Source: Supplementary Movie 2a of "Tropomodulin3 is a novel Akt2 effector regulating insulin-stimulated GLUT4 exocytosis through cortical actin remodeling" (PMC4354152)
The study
The authors use cultured mouse 3T3-L1 adipocytes to ask whether tropomodulin 3 (Tmod3), a protein that caps the pointed end of actin filaments, has a role in the response to insulin. They deplete Tmod3 with shRNA, in some cells put back mutant versions, and film actin with or without insulin.

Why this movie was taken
It is the no-insulin (mock) recording of a Tmod3-knockdown cell, to be set beside a knockdown cell given insulin and beside control cells. The cell expresses Lifeact-tdTomato (red), which labels filamentous actin. Cells were serum starved for 2 h and imaged live at 37 °C by TIRF microscopy, which shows only about the lowest 200 nm of the cell, next to the glass. Single panel; images every 15 s for 30 min according to the caption. No clock or scale bar is visible in the two frames checked.

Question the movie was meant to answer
In a cell depleted of Tmod3 and not given insulin, what does filamentous actin do over time at the cell edge and across the ventral surface?

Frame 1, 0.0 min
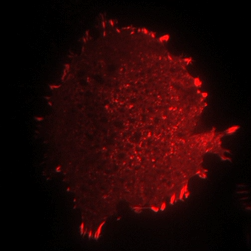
This is the underside of a fat cell, where a thin cortex of actin filaments lies beneath the plasma membrane. Filaments add subunits mainly at barbed ends and lose them at pointed ends; Tmod3 caps pointed ends and slows exchange there. From other work, insulin acting through PI3K and Akt remodels this cortex as vesicles carrying the glucose transporter GLUT4 arrive and fuse. Here Tmod3 is depleted and no insulin is given, so the movie tests how the actin behaves at rest without its cap.

The starved cell starts well spread and anchored. Lifeact marks dense, short actin bundles around its margin, many pointing outward, with the edge bowed inward between several of them. That suggests a membrane under tension between attachment points; the bundles probably end at focal adhesions, though no adhesion marker is present. A broad arm between neighbouring bays, tipped by one strong bundle and finer spikes, could be extending or be left behind by retraction; one frame cannot say. No continuous ruffling lamellipodium is evident.

Across the ventral surface, actin forms puncta and short linked segments around actin-poor gaps, without long stress fibres. The puncta may be cortical patches or endocytic sites. Their weaker signal on one side may reflect looser contact with the glass rather than less actin.

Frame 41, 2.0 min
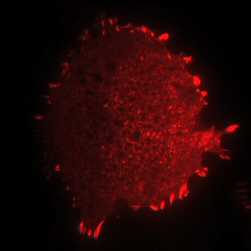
The cell holds its outline while the actin beneath it turns over, so edge and ventral cortex are behaving on different timescales. The marginal bundles keep their places and orientation, and the bays between them neither deepen nor fill, as expected if the bundles are anchored and membrane tension is balanced. Stable bundles can still exchange subunits, which Lifeact cannot reveal. The broad arm neither extends nor retracts, so for now it is a held protrusion.

On the ventral surface, several of the strongest puncta and short linked segments weaken, and finer puncta occupy much of the central cortex by 2 min. This probably reflects local assembly and disassembly of small actin patches, with some puncta moving in or out of the TIRF layer. Several larger actin-poor gaps persist; lipid droplets or other organelles may exclude actin there. Lifeact looks stronger in the arm at 2 min, but it fluctuated earlier, so sustained assembly is not established. Nor can this cell alone tie the turnover to Tmod3 loss.

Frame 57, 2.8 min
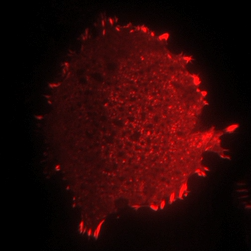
The ventral cortex keeps remodelling patch by patch. Near the cell centre, on the side facing the arm, a short row of strong actin puncta breaks up: most of its members fade within about half a minute, while one among them stays strong and is still detectable at 2.8 min. Because close neighbours fade independently, a shift of the whole membrane or of focus is an unlikely cause. Local filament disassembly, or inward movement of single patches out of the TIRF layer, fits better. In other cells, actin at endocytic sites turns over in tens of seconds, so some puncta may be such sites, but that needs a clathrin marker.

The larger actin-poor gaps persist, so something longer-lived than the patches probably holds them open. The marginal bundles and bays again keep their places, and the arm neither extends nor retracts. Lifeact stays dense at its base, without clear net assembly.

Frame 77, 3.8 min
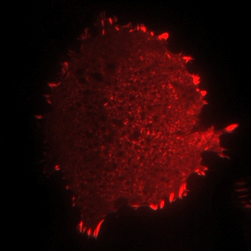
The ventral cortex seems to rebuild actin patches where earlier ones faded. Beside the punctum that survived the break-up near the cell centre, neighbours strengthen from about 3.3 min, and by 3.8 min a short row of puncta stands there again. This favours a lasting site that assembles actin repeatedly, perhaps around an organelle or a membrane domain that keeps recruiting nucleators, over patches that form once at random. Patches moving back into the TIRF layer could look the same. Elsewhere, individual puncta fade or strengthen while several actin-poor gaps stay open, so the mesh turns over without reorganising as a whole.

Lifeact at the arm's base dims by 3.8 min, but only in step with the whole ventral cortex, so this is probably a focus or illumination change and not local filament loss. The base gains nothing relative to the cortex either, which argues against sustained assembly driving the arm outward. The upper prong of the forked spike at the arm's outer corner shortens, a small local retraction, while the tip bundle stays strong and in place. The main marginal bundles and bays still hold, with no ruffling: without insulin, this cell keeps most of its edge anchored.

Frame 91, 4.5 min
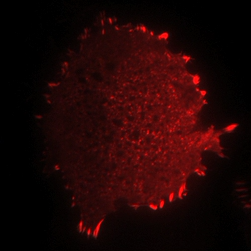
The rebuilt actin patches near the cell centre now persist instead of quickly dispersing. The short row stays recognisable from 3.8 to 4.5 min and, set against the surrounding cortex, is about as strong at the end. This supports a lasting site where assembly and loss stay roughly balanced for a while. A single brief endocytic burst fits the row less well, although repeated bursts at one site remain possible.

Patches elsewhere change independently. Just inside the bay above the arm, one patch strengthens abruptly at 4.0 min and holds to 4.5 min, probably a burst of local nucleation, while a few between the row and the lower margin become more distinct. Larger actin-poor gaps stay open, so turnover remains local.

Lifeact at the arm's base dims together with the rest of the cortex, so it shows no clear local loss yet. The forked spike at the arm's outer corner does retract: its upper prong shrinks to a stub and its lower prong thins by 4.5 min, as expected where a fine protrusion loses its adhesion or its filaments. The tip bundle and the main anchors and bays still hold.

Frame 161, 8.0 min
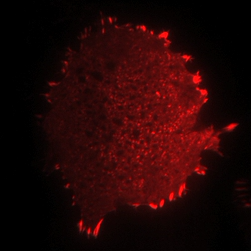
The cell now remodels its edge unevenly, losing an anchor on the margin opposite the arm while assembling actin at selected anchors near it. The outer bundle on that far margin loses nearly half its Lifeact between 4.5 and 8.0 min, so an adhesion is probably weakening there. Above the arm, one dense bundle sprouts short spikes by about 7 min, and its neighbour thickens and joins actin beside it from about 6.2 min; another bundle farther along gains a small side patch, which doubles in strength. Polymerisation and bundling at existing adhesions probably drive these gains. The bays stay open, so this is local edge activity, not spreading. The arm's tip bundle holds, while its lower spike thins and shortens and its base loses about a tenth of its Lifeact relative to the cortex.

Across the ventral cortex, the central row dwindles to one dominant punctum, which weakens the idea of a persistent row. A separate patch nearer the upper spiking bundles strengthens from about 6.2 min into a compact, elongated focus, suggesting sustained assembly, perhaps at a membrane or vesicle site. By 8.0 min puncta also line up inward from the bay above the arm. Lifeact brightens widely then, but this line stands out from the cortex around it, so part of the gain is local.

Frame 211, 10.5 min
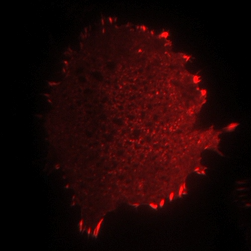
The cell dismantles some actin structures while building others, with most of its outline in place. The elongated focus facing the upper spiking bundles shrinks to a compact punctum by about 8.8 min, is weakest near 9.5 min and partly recovers by 10.5 min, so assembly there rises and falls without the site being lost. Another compact focus, first faint near 9 min, becomes strong near the upper margin by about 10 min, where the cortex had few strong puncta. Their different timing points to local control of assembly, although movement into or out of the TIRF layer remains possible.

Along the bay above the arm, the string of puncta gives way at 8.8 to 9.2 min to a denser patch beside the marginal bundle, which strengthens further to about 10.3 min and is still strong at 10.5 min. Filaments were probably gathered or newly nucleated there and kept for more than a minute. The neighbouring bundle becomes more compact, while the one above keeps short spikes; this edge activity has not become spreading. The arm and the other main anchors hold, but the outer bundle on the margin opposite the arm is down to about a third of its starting strength. Lifeact dims broadly at 10.5 min, so wholesale cortical disassembly cannot be inferred.

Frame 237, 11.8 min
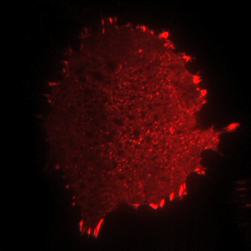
The cortex gathers actin at a few ventral sites while most of the edge stays anchored. Near the cell centre, separate puncta give way from about 10.9 min to a short, hooked chain bordering an actin-poor gap, and the chain still stands at 11.8 min. Lasting nearly a minute beside a gap, it fits nucleation along the border of an organelle or membrane domain better than one brief endocytic burst. This revives the idea of recurrent central assembly, though it may not be the earlier row's site.

Inward from the bay above the arm, a line of puncta fades by about 11.1 min, then a compact cluster strengthens at its inner end by 11.6 min. Regrowth there or merging of neighbours could explain this. The denser patch on that bay stays strong to about 11.3 min, then loses nearly half its strength and loosens into faint streaks by 11.8 min, so after about two and a half minutes it is coming apart. The bay edge beside it begins to draw inward slightly, perhaps because cortical support there falls.

At the margin, a small bundle beside a strong upper anchor broadens, while the arm's lower spike thins further. The main anchors hold, without ruffling. Lifeact also brightens broadly, so general cortical assembly cannot be inferred.

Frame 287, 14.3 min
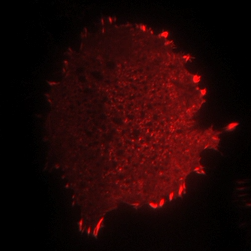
The cortex takes apart its central actin chain piece by piece, and the bay above the arm bows inward. The hooked chain beside the actin-poor gap holds until about 13.1 min, then its links fade, leaving a few separate puncta by 13.9 min. It therefore lasted about two minutes, longer than a typical single endocytic burst in other cells; a local balance of nucleation and filament loss probably sustained it. The gap outlasts the chain, so the chain is not what keeps it open.

The bay edge draws in by about 2% of the cell's width, mostly by 12.3 min, just as the dense actin patch beside it has thinned, and then stays there. Membrane held between two anchors would bow inward if cortical support fell, though slight lifting from the glass could contribute. Actin on this bay partly recovers at 12.3 to 13 min, weakens by 13.5 min and strengthens again by 14.3 min, suggesting repeated assembly there without advance.

The compact cluster inward from the bay also loosens from about 13.1 min, and the focus near the upper margin disappears around then, roughly three minutes after it became strong. Near the arm's outer end, a short streak sharpens to 14.3 min despite broad Lifeact dimming, probably local bundling. The arm does not advance; its lower spike fades further.

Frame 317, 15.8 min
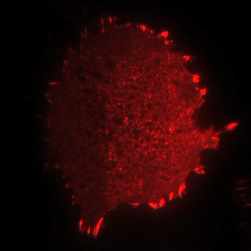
The cortex now shows a small actin ring at the rim of a lasting actin-poor spot. Near the cell centre, on the side facing the arm, several strong puncta weaken by about 15.1 min and a ring becomes distinct there, lasting to 15.8 min. The spot inside it was already actin-poor before the stronger puncta beside it faded, so the ring probably marks actin at the border of a small organelle contact or membrane domain, revealed as those puncta go, more than filaments gathering around a newly arrived vesicle. An endocytic or fusion structure cannot be excluded without a cargo marker.

Beside a central actin-poor gap, a compact patch lengthens into a short segment by 15.8 min, supporting repeated assembly at gap borders. The cluster inward from the bay, near the arm's base, weakens around 15.1 min and then strengthens from 15.5 min, so its earlier loosening was not permanent. The gain exceeds the broader Lifeact brightening, so it is at least partly local.

The actin streak along the bay shortens to a compact patch and then weakens. Two upper anchors lose some of their spikes, but the short bundle near the arm's outer end stays strong, so some of these small structures outlast others. The main bundles hold, and the bay keeps its deeper outline.

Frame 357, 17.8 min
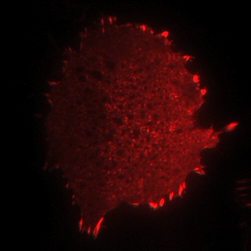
The cortex rearranges actin around the small ring and gathers a similar group elsewhere, so these structures seem to be locally controlled. The ring near the cell centre is fairly even to about 16.3 min, then becomes lopsided as one side strengthens into a punctum by 16.5 to 16.8 min; the actin-poor spot it bordered stays open. Loss and regrowth at a fixed border fit this better than a vesicle that comes and goes. Inward from the two upper anchors above the bay, puncta gather from about 17.4 min into a small rosette by 17.8 min. Nucleation around a membrane site could produce it, though chance grouping of neighbouring patches remains possible.

Puncta beside a central gap strengthen around 17.1 to 17.4 min, then partly fade, while the gap stays open. The cluster near the arm's base lasts throughout, tightening around 16.8 min before loosening slightly, which supports a site of sustained or repeated assembly.

At the margin, a side patch beside an upper anchor fades. The short bundle near the arm's outer end holds to about 17 min and then weakens, and the arm's thin lower spike is all but gone by 17.8 min. The tip bundle and main anchors hold: without insulin, local bundles are lost with little retraction beside the arm.

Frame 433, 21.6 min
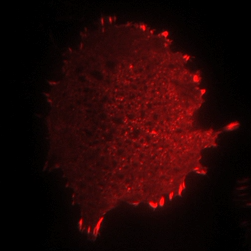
The cortex again takes down old actin assemblies and builds compact new ones. The rosette inward from the upper anchors loosens by about 19.1 min, having lasted little more than a minute. The cluster near the arm's base also disperses by then, so it was long-lived but not permanent. Between the central gaps and the arm, a patch condenses from about 19.7 min, is strong by 20.4 min and has lengthened slightly by 21.6 min. Another focus toward the upper margin lasts from about 20.3 min. Persistence beyond a minute suggests continued nucleation or filament gathering at fixed membrane sites, without showing what recruits it.

On the bay above the arm, actin condenses near 19.7 min and loosens again, supporting repeated assembly there. The arm's outer margin bows inward by one to two percent of the cell's width and its end narrows, after its outer bundle and lower spike were lost; membrane is probably pulled taut between attachments as cortical support falls. The tip bundle holds, and from about 20 min a faint fringe of actin begins to spread beside it. On the margin opposite the arm, the last trace of the outer bundle remains and the edge continues a very slow inward drift. Elsewhere the outline stays anchored.

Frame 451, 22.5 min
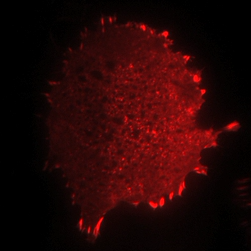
The cortex is rebuilding actin along the bay above the arm while its central assemblies rearrange. Just inside that bay, a diffuse patch gathers from about 21.8 min and is compact and strong by 22.5 min. The neighbouring edge moves outward slightly at most. Repeated condensation here suggests that nucleation or filament gathering restarts in the same region, perhaps near adhesions, without yet driving sustained protrusion.

Beside a central actin-poor gap, puncta tighten into a short curved chain around 22.1 to 22.2 min, then weaken slightly, again favouring assembly at gap borders. Nearer the lower bay, a small curved cluster is distinct to about 22.3 min and weaker by 22.5 min, so it may be a brief membrane-site event. The elongated patch between the gaps and the arm shrinks, showing loss alongside this assembly.

The arm's lower margin gains a thin actin rim, and its slight retraction does not clearly continue. Its tip bundle stays in place while a thin fringe of actin spreads around its outer end, and the upper anchor above the bay sprouts a few fine spikes. These probably reflect local polymerisation at established adhesions, small protrusions without movement of the anchors themselves.

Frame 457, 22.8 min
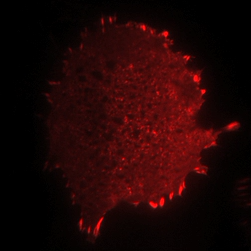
The cell changes little in these roughly 15 seconds, and the clearest difference is a broad Lifeact dimming, by about a seventh, at 22.8 min. The dimming spans the ventral cortex, the marginal bundles and the neighbouring cell at once, while the pattern of puncta and gaps stays as similar as between other successive images. A small change in focus or illumination is therefore likelier than cell-wide filament loss.

The patch along the bay above the arm dims only in step with its surroundings and keeps its contrast and shape, so it has not begun to disassemble. The neighbouring edge does not advance, so this latest condensation has still not driven protrusion.

Beside the central gap, the short curved chain keeps its shape, so it outlasts the interval as a local assembly. The thin actin rim on the arm's lower margin also remains despite the dimming, probably bundled filaments supporting the taut, inward-bowed edge. The arm's tip bundle, with its fringe, and the main anchors hold.

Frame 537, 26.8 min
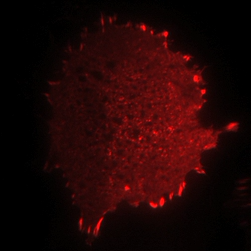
The cortex concentrates actin into one unusually strong ventral focus while the edge on the upper flank starts to spread locally. Just inside the lower margin, a small punctum with a faint partner builds from about 23 min, is compact by 24.3 min, peaks near 25.5 min and is only slightly weaker by 26.8 min. Growth over more than two minutes is slow for a single endocytic burst. Sustained nucleation around a larger membrane site or a small podosome-like adhesion is possible, but neither is marked here.

The curved cluster beside the central gap holds through 25.5 min, then largely disperses by 26.8 min. Nearer the arm, other puncta strengthen by 26.2 min, so loss and assembly again proceed locally. The patch on the bay above the arm does disassemble: still compact at 23.4 min, it loosens into a thin streak along the edge by 26.3 min, without advance.

Between two upper anchors, a thin actin-containing margin edged with fine spikes pushes into the bay from about 23.5 min and stays, probably polymerisation-driven local spreading from the lower of the two anchors. The arm's outer margin stops retracting and begins to regain ground. The small anchor below the arm narrows as part of its hooked bundle is lost. The tip bundle and main anchors hold.

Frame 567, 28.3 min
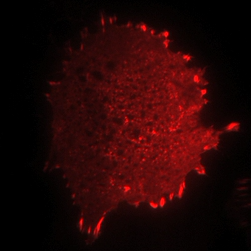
The cortex draws actin into a line along a route it has used before. Inward from the bay above the arm, filaments link the cluster near the arm's base to actin beside the anchor at the bay's upper end. This arc is faint at 27.3 min, distinct by 27.6 to 27.8 min and still there at 28.3 min. Puncta lined up on nearly the same route around 5 and 8 min, and a weaker line stood there near 25 min, so this cortex probably holds a lasting path where patches form or filaments align. Because it roughly follows the concave edge, the arc may be a contractile bundle bearing tension between anchors, though myosin is not marked. Aligned patch assembly could look similar.

A second, weaker row of puncta sharpens inward from the upper anchors, bordering an actin-poor area. A patch beside a central gap strengthens from 27.6 min and persists, again fitting assembly at gap borders. The strong focus near the lower margin survives but is past its peak.

On the upper flank, a new small bundle grows outward beside an anchor, and the arm's outer margin edges outward again. The arm's lower rim shrinks to a smaller patch, while the anchor below it briefly regains a prong. The bay above the arm barely moves, but the margin opposite the arm draws in by about 1% of the cell's width.

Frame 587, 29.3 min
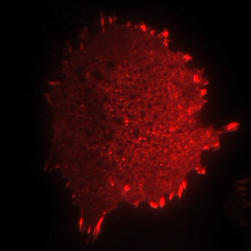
The cortex lets the curved arc inside the bay weaken soon after it formed. The arc thins unevenly from about 28.5 min, with only short segments and the end cluster standing out by 29 min, and mostly separate puncta remain by 29.3 min. The bay edge hardly moves as it goes. This weakens my suggestion of a tension-bearing contractile bundle and favours a temporary alignment of patches, although a weak bundle could dissolve without visible recoil.

Near the central gaps, a strong patch fades around 28.6 to 28.8 min, while finer puncta line up between the gaps and the arm's base. The cortex is probably redistributing assembly among nearby sites. Lifeact also brightens broadly and steadily, which may be focus, so a general gain of filaments cannot be inferred.

The clearest assembly is at the edge near the arm. The new bundle beside an upper anchor strengthens markedly, and on the arm's lower margin a second compact bundle strengthens from 28.8 min at the outer corner as the arm's margin moves outward slightly; both probably form over new or growing adhesions. The anchor below the arm loses its prong while its outer part strengthens, so it is rebuilt more than lost. The tip bundle and main anchors persist without ruffling.

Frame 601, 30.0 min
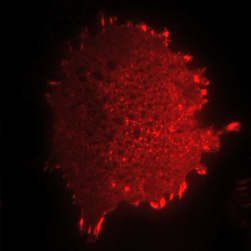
The cell ends the recording still swapping small actin assemblies, with its edge gaining ground in places near the arm and losing it on the opposite side. At the arm's outer corner, the compact bundle loosens from about 29.8 min into a fringe of fine spikes, while the arm moves outward slightly. Filaments there probably splay or regrow as short protrusions, so my suggestion that the bundle formed over an adhesion now looks weaker. The new bundle beside an upper anchor is stronger still. The margin opposite the arm, its outer bundle now gone, continues to draw in.

Near the central gaps, a thin straight actin segment fades by about 29.9 min as nearby puncta persist. A compact focus strengthens inside the bay, and the cluster by the arm's base tightens, again possibly around a membrane site. Lifeact has risen by about a third since 27 min, but it rises in every region and partly in the neighbouring cell too, so focus or illumination probably contributes much of it.

Over the 30 minutes, this unstimulated, Tmod3-depleted cell keeps most main anchors and remodels its ventral cortex locally, with slow retraction on one side, small local advances on the other and no sustained ruffling. Whether Tmod3 loss changes that turnover needs many control and insulin-treated cells.

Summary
Beneath this fat cell's membrane, a thin actin cortex turns over while denser bundles, probably ending at focal adhesions, hold the edge. Without insulin and with Tmod3 depleted, the cell keeps most main anchors for 30 min. Ventral puncta come and go within tens of seconds to minutes, many at sites used again later. A central hooked chain lasts from about 10.9 to 13.1 min; a small ring, at the rim of a lasting actin-poor spot, is clearest from about 15.2 to 16.4 min. Along one route inside the bay above the arm, actin lines up near 5 and 8 min, weakly near 25 min, and as a clear arc from 27.5 to 29 min. A focus near the lower margin builds from about 23 min, peaks near 25.5 min and remains, weaker, at 30.0 min.

The edge moves slowly and unevenly. The margin opposite the arm draws inward as a small outer anchor fades. The bay above the arm deepens near 12 min, and the arm's outer margin bows in from about 17 to 24 min and then mostly recovers. From about 23.5 min the upper flank spreads slightly between two anchors and adds a bundle. The arm's forked spike loses one prong by about 5 min and the other by about 18 min; a fringe of fine spikes forms by 30.0 min.

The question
In this cell, cortical actin keeps remodelling locally across the ventral surface, as brief puncta, chains and lines. Total filament amount cannot be judged: Lifeact signal rises and falls across the whole field, including a rise of about a third in the last 3 min, and focus may explain much of this. Edge actin stays in anchored bundles with short spikes, without sustained ruffling; shifts are local and slow.

The movie answers the descriptive question for one cell, most directly at 0.0, 8.0, 21.6 and 30.0 min for the edge, and at 10.9 to 16.8 and 23 to 30.0 min for the ventral cortex. In the paper's resting control cell (Movie 1a), puncta change at a similar pace: in both cells the changing part of the pattern has lost about half its similarity after one minute. In the latrunculin-treated control cell (Movie 1c) that takes about two minutes. With one cell of each, this gives no sign that Tmod3 loss alone alters resting turnover, but cannot rule it out.

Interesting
First, the outer anchor opposite the arm loses half its actin by about 6 min and is gone by 30 min, while that margin retracts by about a twentieth of the cell's width, fastest after 27 min. The flank beside the arm meanwhile adds spikes and a bundle. This could be weak spontaneous polarity. I am confident of the retraction, less so of polarity. Film paxillin with a membrane marker in many resting cells, with and without Tmod3.

Second, many actin-poor gaps keep their positions for all 30 min while puncta turn over at their borders. Lipid droplets or other organelles close to the membrane may exclude actin. The persistence is clear; the cause is a guess. Similar gaps persist in the control cell, so they are not peculiar to Tmod3 loss. Image Lifeact with droplet, ER and caveolin markers.

Third, the focus near the lower margin outlasts most puncta, growing over more than two minutes and lasting to the end. It could be a podosome-like adhesion or a lasting membrane site. I am fairly sure of its persistence, unsure of its identity. Test with cortactin, vinculin, clathrin and GLUT4 markers, and block Arp2/3.

